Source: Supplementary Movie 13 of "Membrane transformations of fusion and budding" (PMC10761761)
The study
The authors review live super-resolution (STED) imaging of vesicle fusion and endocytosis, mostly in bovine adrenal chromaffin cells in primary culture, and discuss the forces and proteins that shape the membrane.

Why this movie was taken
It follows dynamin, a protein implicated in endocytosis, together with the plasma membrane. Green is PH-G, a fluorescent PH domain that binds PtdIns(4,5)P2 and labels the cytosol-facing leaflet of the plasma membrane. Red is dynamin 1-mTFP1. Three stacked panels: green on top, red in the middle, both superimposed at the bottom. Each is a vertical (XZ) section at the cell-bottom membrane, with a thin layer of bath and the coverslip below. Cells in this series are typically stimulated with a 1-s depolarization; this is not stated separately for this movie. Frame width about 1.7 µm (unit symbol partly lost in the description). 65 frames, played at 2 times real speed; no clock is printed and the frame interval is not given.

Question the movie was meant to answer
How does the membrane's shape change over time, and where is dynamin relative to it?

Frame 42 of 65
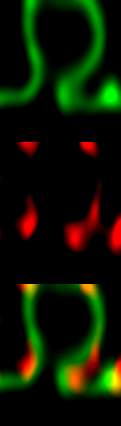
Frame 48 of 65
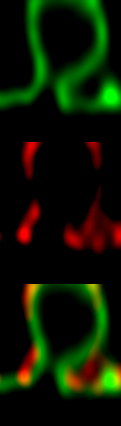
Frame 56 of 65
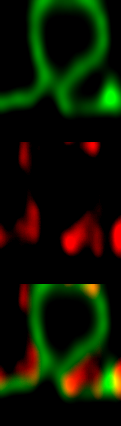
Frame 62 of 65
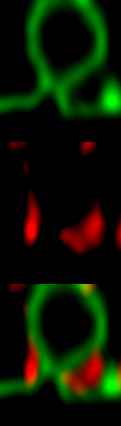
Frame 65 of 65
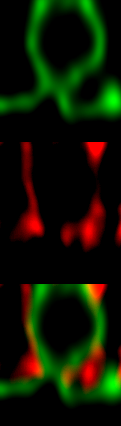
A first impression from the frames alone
The closed-looking neck is no brighter in PH-G than a single wall, although two walls should add up there. Seen: when the walls meet they form a continuous bridge that is not brighter than the walls above; the earlier note put it at about two-thirds of one wall. Inference: if two PtdIns(4,5)P2-bearing walls lay within one resolution element, their PH-G signals should sum. A dim bridge therefore means either that the walls are still separated and only blurred together (an unresolved open pore), or that PH-G is truly depleted at the neck. Depletion could come from lipid conversion or from dynamin's own PH domain competing with PH-G for the same lipid. The first option weakens the closure reading; the second would be a local lipid change at the moment of closure.

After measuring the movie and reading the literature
Dim pinched neck looks like two unmerged walls
In one forming vesicle the pinched neck looks dim mostly because its two membrane walls are still about a quarter of a micrometre apart and their blurred edges overlap, so loss of the membrane lipid is not needed to explain it, though this movie alone cannot rule it out.

What cannot be tested comes first. This movie has no bath dye, no second lipid probe and one optical plane, so whether the pore was open, and whether lipid was lost, are inferences from a single event.

What is seen: the membrane rises, its base narrows with dynamin beside it, and by frames 54-63 the neck looks bridged. The bridge exceeds one wall in 0 of 10 frames, averaging 0.73 and rising from 0.48 to 0.91 (median 0.69 by a second measure). It is not saturated, and frames are not repeated.

The likely cause is blur. Two separate peaks are firm in 9 of 10 frames and marginal in frame 63, about 323 falling to 232 nm apart. The bridge brightens as they approach (r = -0.97), although both values come from one profile. Adding the walls of earlier open frames at matched separation leaves no deficit: observed/predicted 1.16 +/- 0.13, with 6 of 12 frames above the model's band and none below. The model is thus imperfect, and its depletion control was insensitive.

Brightness around the neck is uneven. The left wall and right foot stay near or above bulb level, but the oblique right wall, which touches dynamin, drops from 0.97 to about 0.72. Flat membrane drops similarly (1.01 to about 0.8), so this is not specific to the neck. A broad one-third lipid dip would have dimmed both flanks to about 0.8; one narrower than about 85 nm would be missed.

Other movies give a contrast. With the same bridge measure, three dye-dimming movies show junctions brighter than a wall in 89 of 89 frames, 72 of them saturated; Movie 9, with no closure claimed, does so in 1 of 45. A different path measure showed no contrast, because it also counts side walls. Different cells and display scaling limit the comparison.

The reader's first option, an unresolved gap, is best supported (about 75%). Lipid conversion or dynamin competition is not needed but not excluded. The rule that two walls must double is too simple: a closed round neck gave about 1 to 1.8 walls in a model.

The source paper does not report this brightness. Fig. 5cII stops at a visibly open neck, the supplement claims constriction only, and the text says pores below about 60 nm need a dye. The nearest paper opened, PMC9237132, defines non-visible but open pores. Only the numbers for this movie are new.

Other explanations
1. PtdIns(4,5)P2 loss by conversion, about 9%. For: oblique right wall falls from 0.97 to about 0.72 U; the same lab reports depolarization-induced PI(4,5)P2 fall and higher P4M at the pre-Omega neck. Against: flat membrane falls similarly (1.01 to about 0.8), so the dimming is not neck-specific; left neck wall stays 0.87-1.20 and right foot 1.02-1.16; no deficit against addition. An imposed 33% dip of sigma 140-200 nm would cut flank peaks from 1.04 to 0.84-0.78; at sigma about 85 nm only to 0.96, so a narrow dip is not excluded.
2. Dynamin PH domain competing with PH-G, about 6%. For: visible dynamin lies against the dim oblique right wall. Against: red is 0 at the well-tracked saddles (black clipping limits this), and the left wall beside dynamin is not dim. Only a dynamin PH mutant would test it.
3. Motion blur, a tilted neck, or a tightest point or closure outside this plane as main cause, about 9%. For: f64-65 reopen; single plane.
4. Pure display artefact, about 1%: clipped black floor and smoothing exist, but the junction is unsaturated.

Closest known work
Nearest, opened: PMC9237132 (passages), the original study (ref. 79). Same cells, probes and event type; visible (>60 nm) versus non-visible pores, the latter still passing A532; Z resolution 150-200 nm. Left as new: only the neck/wall PH-G numbers for this movie, a measurement of a known limit. Its own figures could not be viewed.
PMC12526769 (opened, passages): PI(4,5)P2-to-PI4P switch drives closure; P4M higher at the pre-Omega neck, yet PI(4,5)P2 densely packed at the pore by MINFLUX. Close to the depletion rival; local PH-G loss at a junction not described in passages read.
PMC11166961 (opened, passages): clathrin at visible and non-visible pores; same definitions, different protein.
PMC5529290, PMC13740135 (not opened, openings only): sub-resolution tubule size from label intensity and image processing.

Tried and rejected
Horizontal rows picked the right foot because the neck is oblique. First saddle search took wrong saddles in f53, 60, 63, 64; replaced by angle-limited tracking, then checked with fixed lines, which weakened f63-65. First cross-movie ratios used unlike regions. A weakest-link path gave 0.67 here and about 0.7 in Movies 10 and 11, i.e. no contrast; I set it aside because its minimum can fall anywhere on the side walls (the dim right wall here), not only at the bridge. The weakest-column measure at the bridge gives the contrast. An earlier statement that walls beside the bridge are simply 'not dim' is withdrawn: it holds for the left wall and right foot only.

